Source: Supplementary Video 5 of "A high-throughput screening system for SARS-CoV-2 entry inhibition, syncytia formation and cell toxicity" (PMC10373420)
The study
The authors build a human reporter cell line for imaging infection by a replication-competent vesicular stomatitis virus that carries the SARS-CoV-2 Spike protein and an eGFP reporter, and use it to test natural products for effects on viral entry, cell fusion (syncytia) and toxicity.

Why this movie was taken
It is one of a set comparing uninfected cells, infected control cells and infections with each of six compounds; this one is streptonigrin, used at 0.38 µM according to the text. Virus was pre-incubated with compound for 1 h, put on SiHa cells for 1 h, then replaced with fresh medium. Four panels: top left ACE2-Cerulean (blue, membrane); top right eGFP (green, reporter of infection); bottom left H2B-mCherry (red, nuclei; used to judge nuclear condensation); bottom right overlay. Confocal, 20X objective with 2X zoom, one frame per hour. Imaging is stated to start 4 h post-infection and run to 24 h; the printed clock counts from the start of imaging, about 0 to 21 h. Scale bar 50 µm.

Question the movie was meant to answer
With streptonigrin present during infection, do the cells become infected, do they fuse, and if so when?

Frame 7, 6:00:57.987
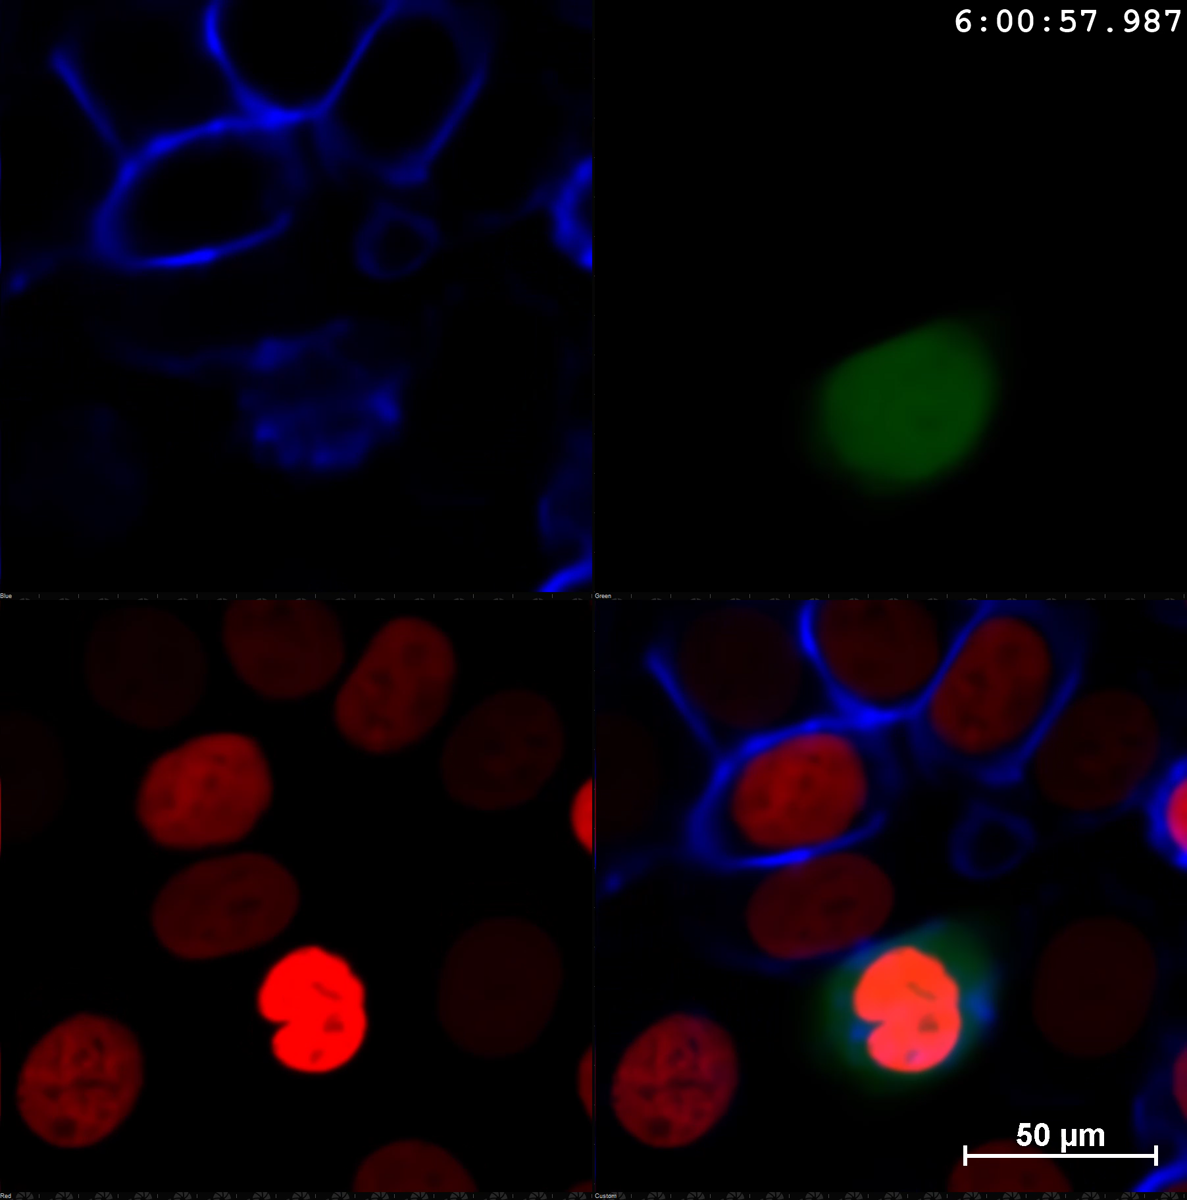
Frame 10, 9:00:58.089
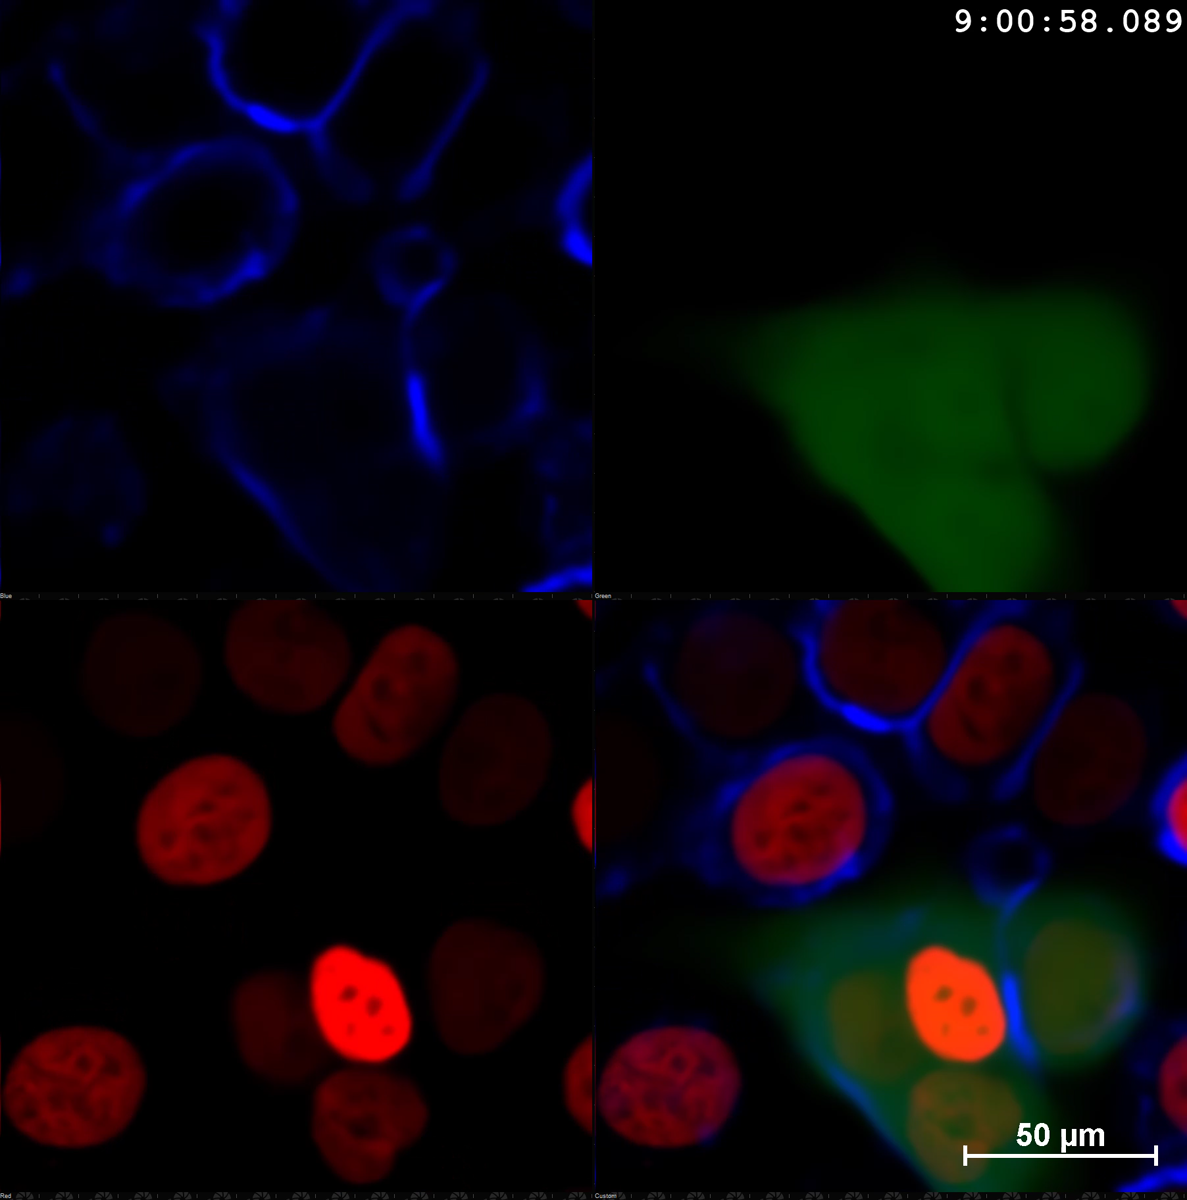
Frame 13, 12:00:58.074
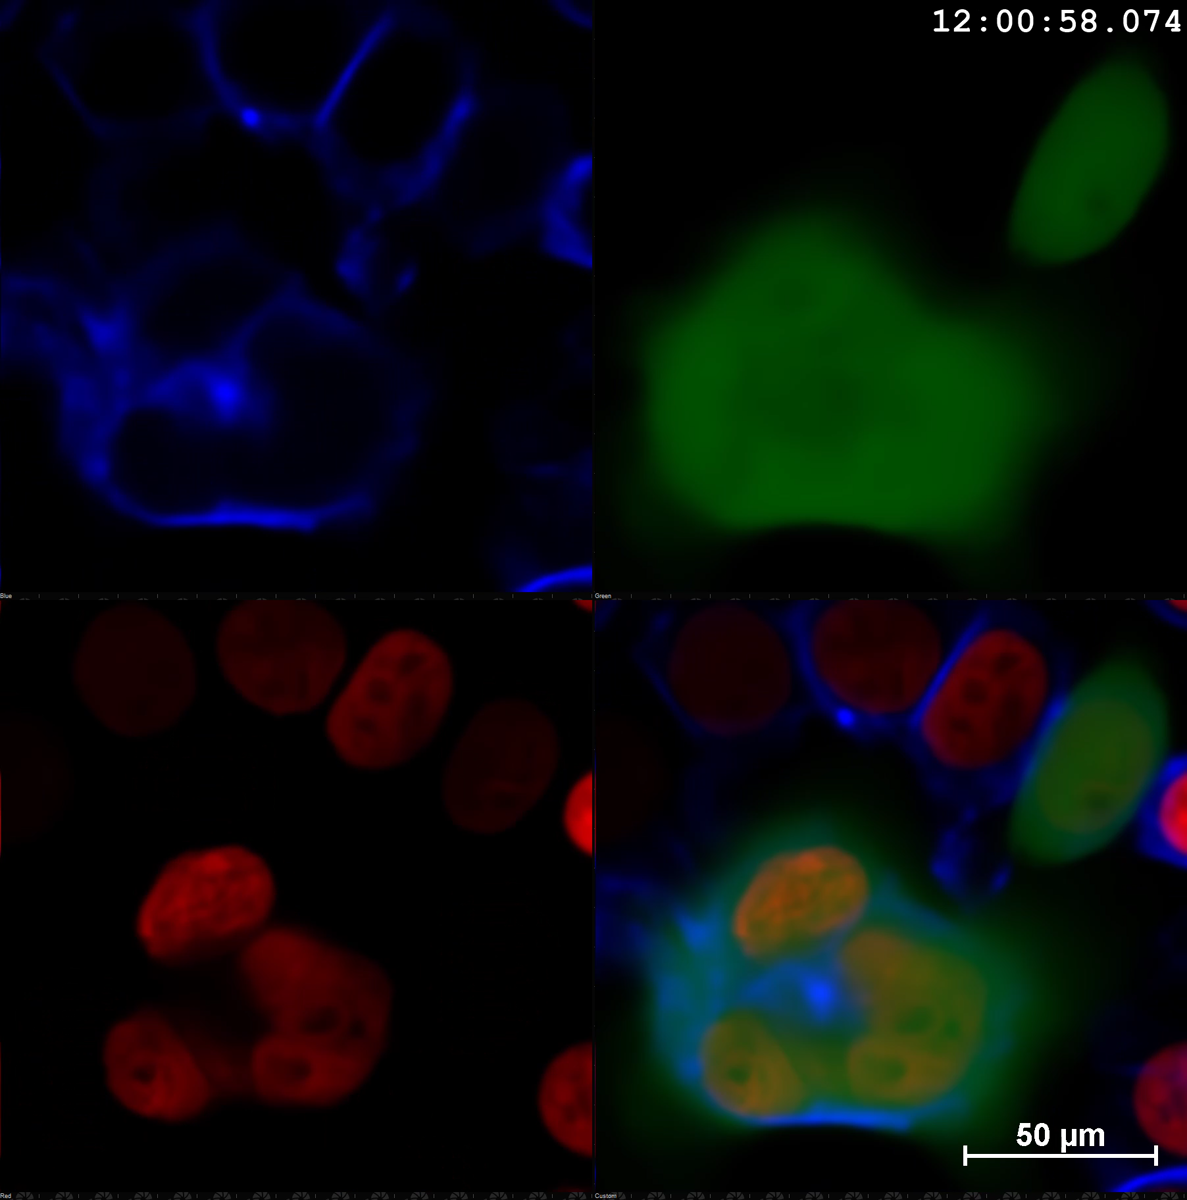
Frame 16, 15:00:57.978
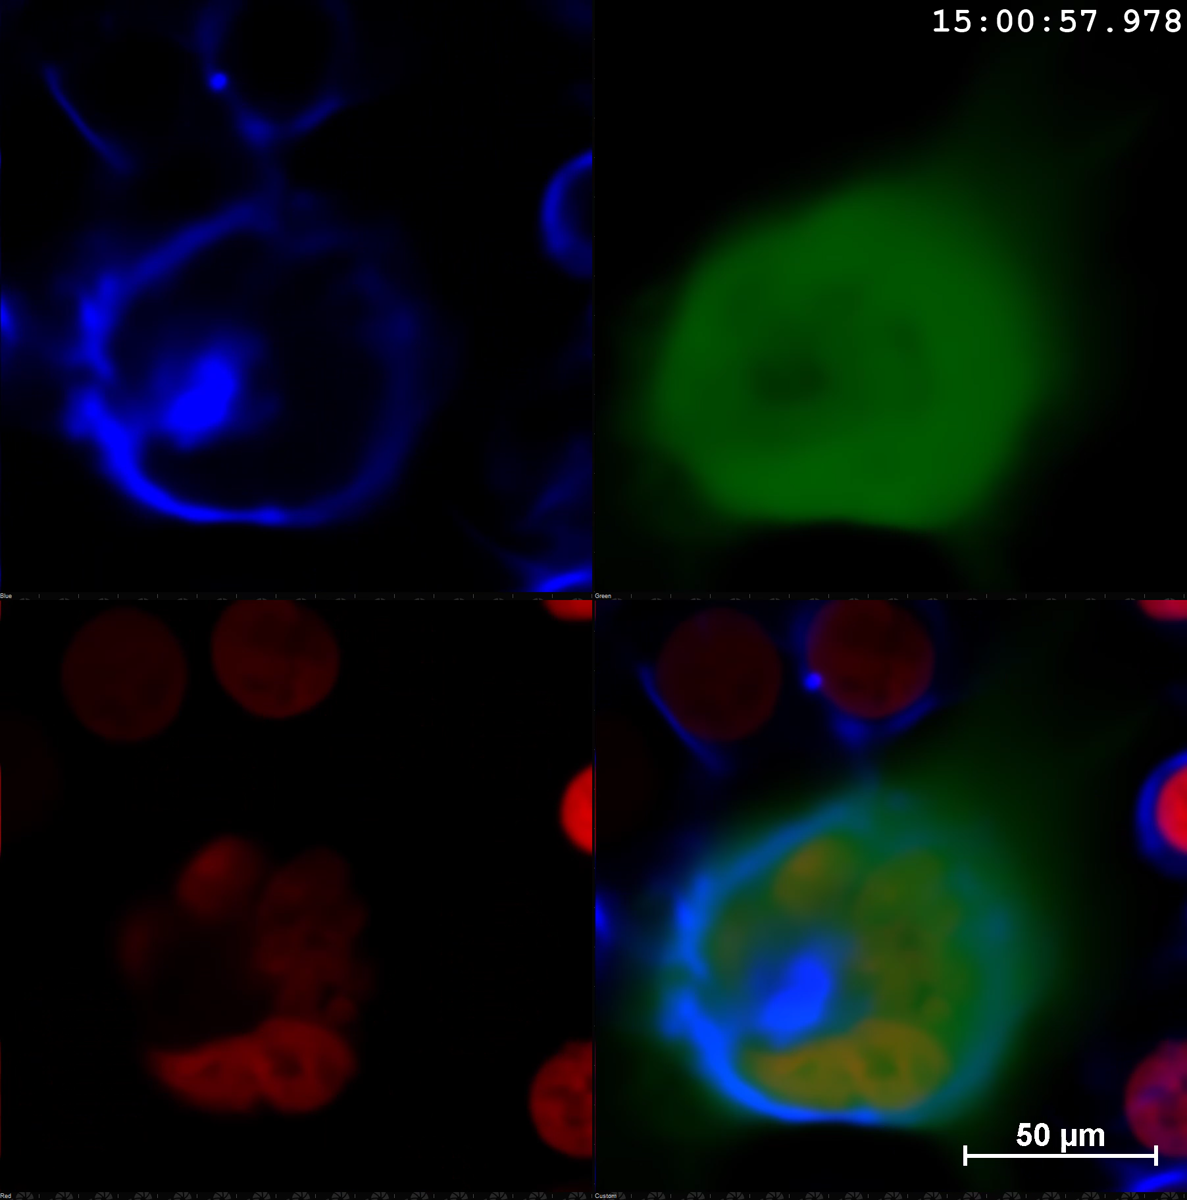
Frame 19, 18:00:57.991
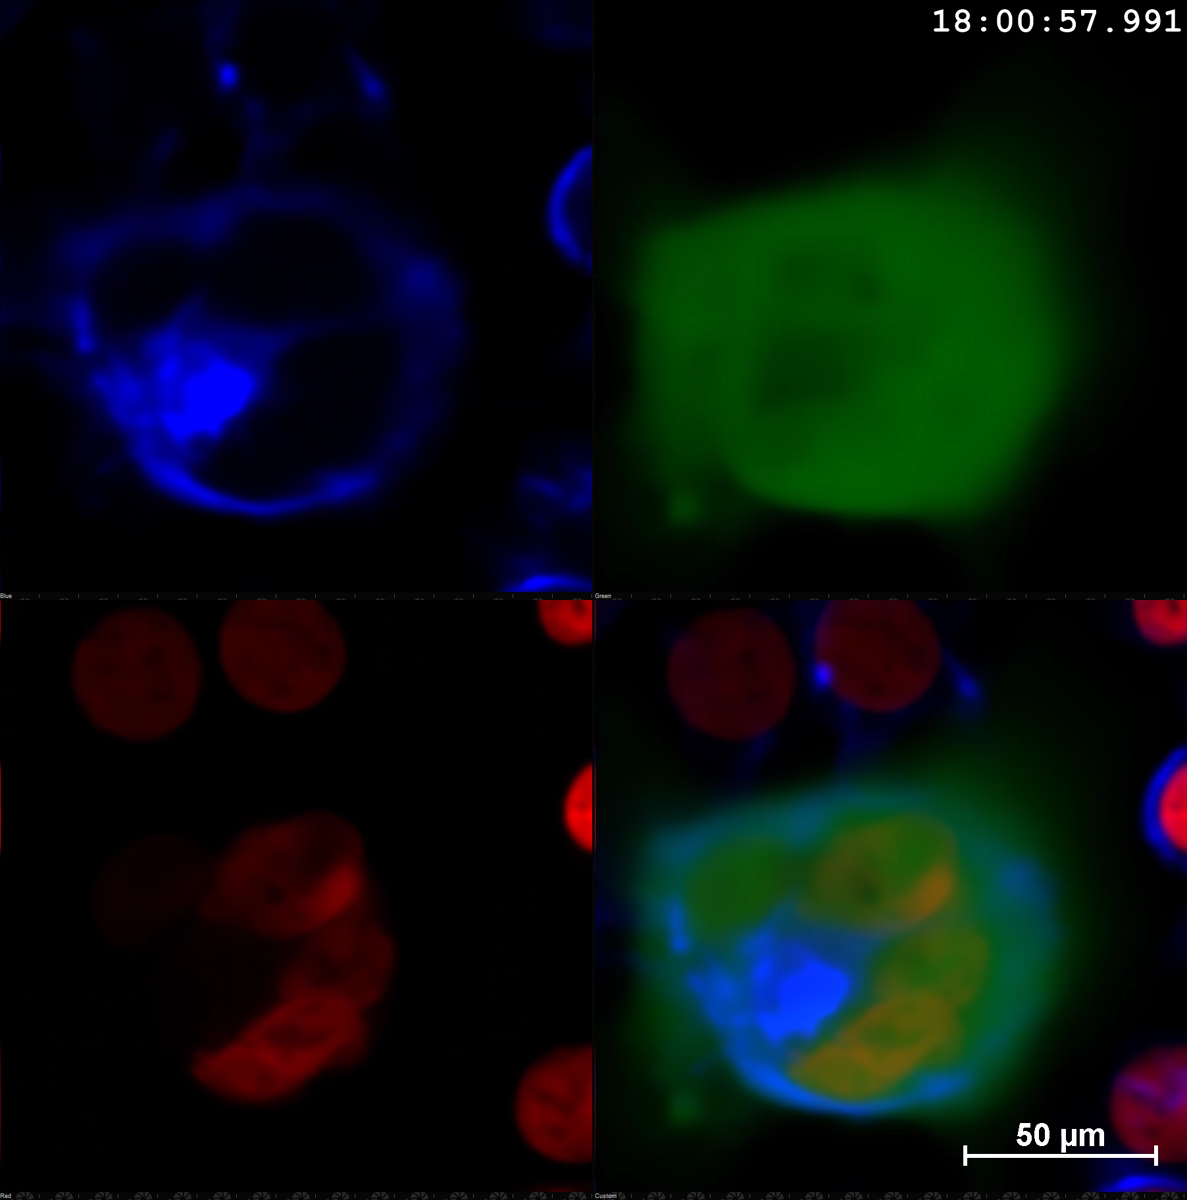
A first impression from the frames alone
Several neighbours on different sides turn eGFP-positive in one hour while in-plane gaps remain. Seen: at 10 h only the central mass is positive. At 11 h three outlying cells are positive, with dark gaps between them and the mass. The first two join by 12 h, while the upper-right cell stays separate and brightens further. The donor needed hours to brighten. Inference: transfer may occur through basal or thin bridges, and the clustering in time suggests the mass became competent to fuse around its whole edge at once, for example when surface Spike passed a threshold. The upper-right cell was dimmer at first and could be an independent infection.

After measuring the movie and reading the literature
Neighbours fill with green before visibly merging
Three of three cells around a growing fused cell went from no green to partly green within one hour and later joined it, most likely by sharing cytoplasm, but their sharing one hourly frame is no more than chance would give.

The decisive tests (a photoactivated protein in the donor, blocking new infection, a fast z-stack) cannot be run on this movie. What follows is seen in one field at one frame per hour.

The eGFP is a soluble reporter made by the infected cell, so a neighbour can turn green by being infected or by sharing cytoplasm. The two differ in tempo. The founder brightened slowly: 1, 1, 2, 8, 28, 58, 94 over seven frames. Three of three outlying cells read zero at 10 h and 60, 43 and 33 at 11 h, against 72 in the mass. Two are inside the mass at 12 h; the third joins at 13 h. Cytoplasmic sharing fits better than three infections. The upper-right cell is least certain, as its hourly gains resemble the founder's later ones. Over the movie, four of seven neighbours were green while a gap or wall still separated them in plane; three of seven were already continuous when first green.

The gaps are not dark. They carry about 10 to 27 along the best path over a zero background. Blur matched to free edges underpredicts this in two of three gaps and explains the third, upper left. Haze reaching out an hour earlier points at one of three cells, the upper right; toward the other two it was no longer than on ordinary sides. Contact above or below the focal plane is thus an inference, passed by both tests in one cell only. Total in-plane green rose more in the filling hour than before (234 against 135-140), which simple redistribution does not predict, although one section does not measure amount.

Fast partial filling across a visible boundary was clear in two of five other movies, control and 17-amino. Slow ramps in 17-amino and Scillaren A may be separate infection.

A synchronised edge is not supported. Joins ran 1, 2, 0, 3, 0, 1 per hour; chance gives three together 54% of the time, and fusion had begun three hours earlier.

The source paper reports syncytia and their start time only, in the passages and figures seen. Content transfer into a still mononuclear ACE2 cell before merger is already described as semi-fusion (PMC10507024), and stepwise fusion at contacts on protrusions in PMC8104966. What remains is one more example in another virus vector and cell line. A fast z-stack with a membrane dye would show where the contacts lie.

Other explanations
1. Separate infection: about 10% for UL/LL, 25% for UR. For: UR's gains of 33 and 28 resemble the founder's later hourly gains (20-36), and UR is the very cell with the best haze evidence. Against: no lag, zero at 10 h, joins at 13 h. Slow rises in other movies (17-amino 1,1,2,2,4,8,16,35,54; Scillaren A 1,5,9,22,39,60,82) are what separate infection may look like, though slow leakage is not excluded.
2. Whole edge competent at once: about 8%. The test that could be run came out against it: joins per hour 1, 2, 0, 3, 0, 1; seven random events in six intervals give three or more together in 54% of trials (8 in 10: 36%). Assumes constant rate and one field, so it shows no support rather than disproof. Fusion had begun 3 h earlier.
3. Focus shift: about 3%; red nuclear values steady from 10 to 11 h (85 to 87, 76 to 75, 23 to 24).
4. Bleed-through, display scaling, spliced frame: about 1%; red-positive green-negative nuclei stay 0, clock regular.
5. Thin tubes rather than broad contacts: not separable; about 15% as the route for LL.

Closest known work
Nearest: PMC10507024 (opened in passages). 4D imaging of Spike cells fusing with ACE2 cells; a semi-fusion state in which a mononuclear ACE2 cell already holds donor mCherry before the pore widens (about 4% of ACE2 cells at 30 min). Same: content transfer before merger. Differs: transfected Spike, co-culture. Left as new: only one more example, with Spike-bearing VSV in SiHa cells; no new principle.
PMC8104966 (opened in passages): fusion at Spike-ACE2 synapses on protrusions, syncytium growing by multiple events.
PMC12691665 (opened in passages): Spike-bearing VSV spreads through syncytia; no per-cell timing in passages seen.
PMC8904465 (not opened; abstract opening only): nanotubes between SARS-CoV-2-infected Vero cells, a lead.
A search for burst or synchronous fusion gave no matching title or abstract.

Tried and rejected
Early eGFP in neighbours at 10 h (outlines match the next frame). Dark gaps (weak signal present). Blur as sole cause of the gap signal (fits UL; underpredicts LL and UR). My earlier statement that haze reached toward UL and UR and was 10-17 px elsewhere: rechecked against a check, only UR has long haze in its own direction, and ordinary sides span 10-26 px. Conservation of total green as proof of sharing: not shown, the rise was larger than before. Clustering: 54% by chance. Control cell pair as a fast-filling repeat: dropped, since it rises at its donors' rate.

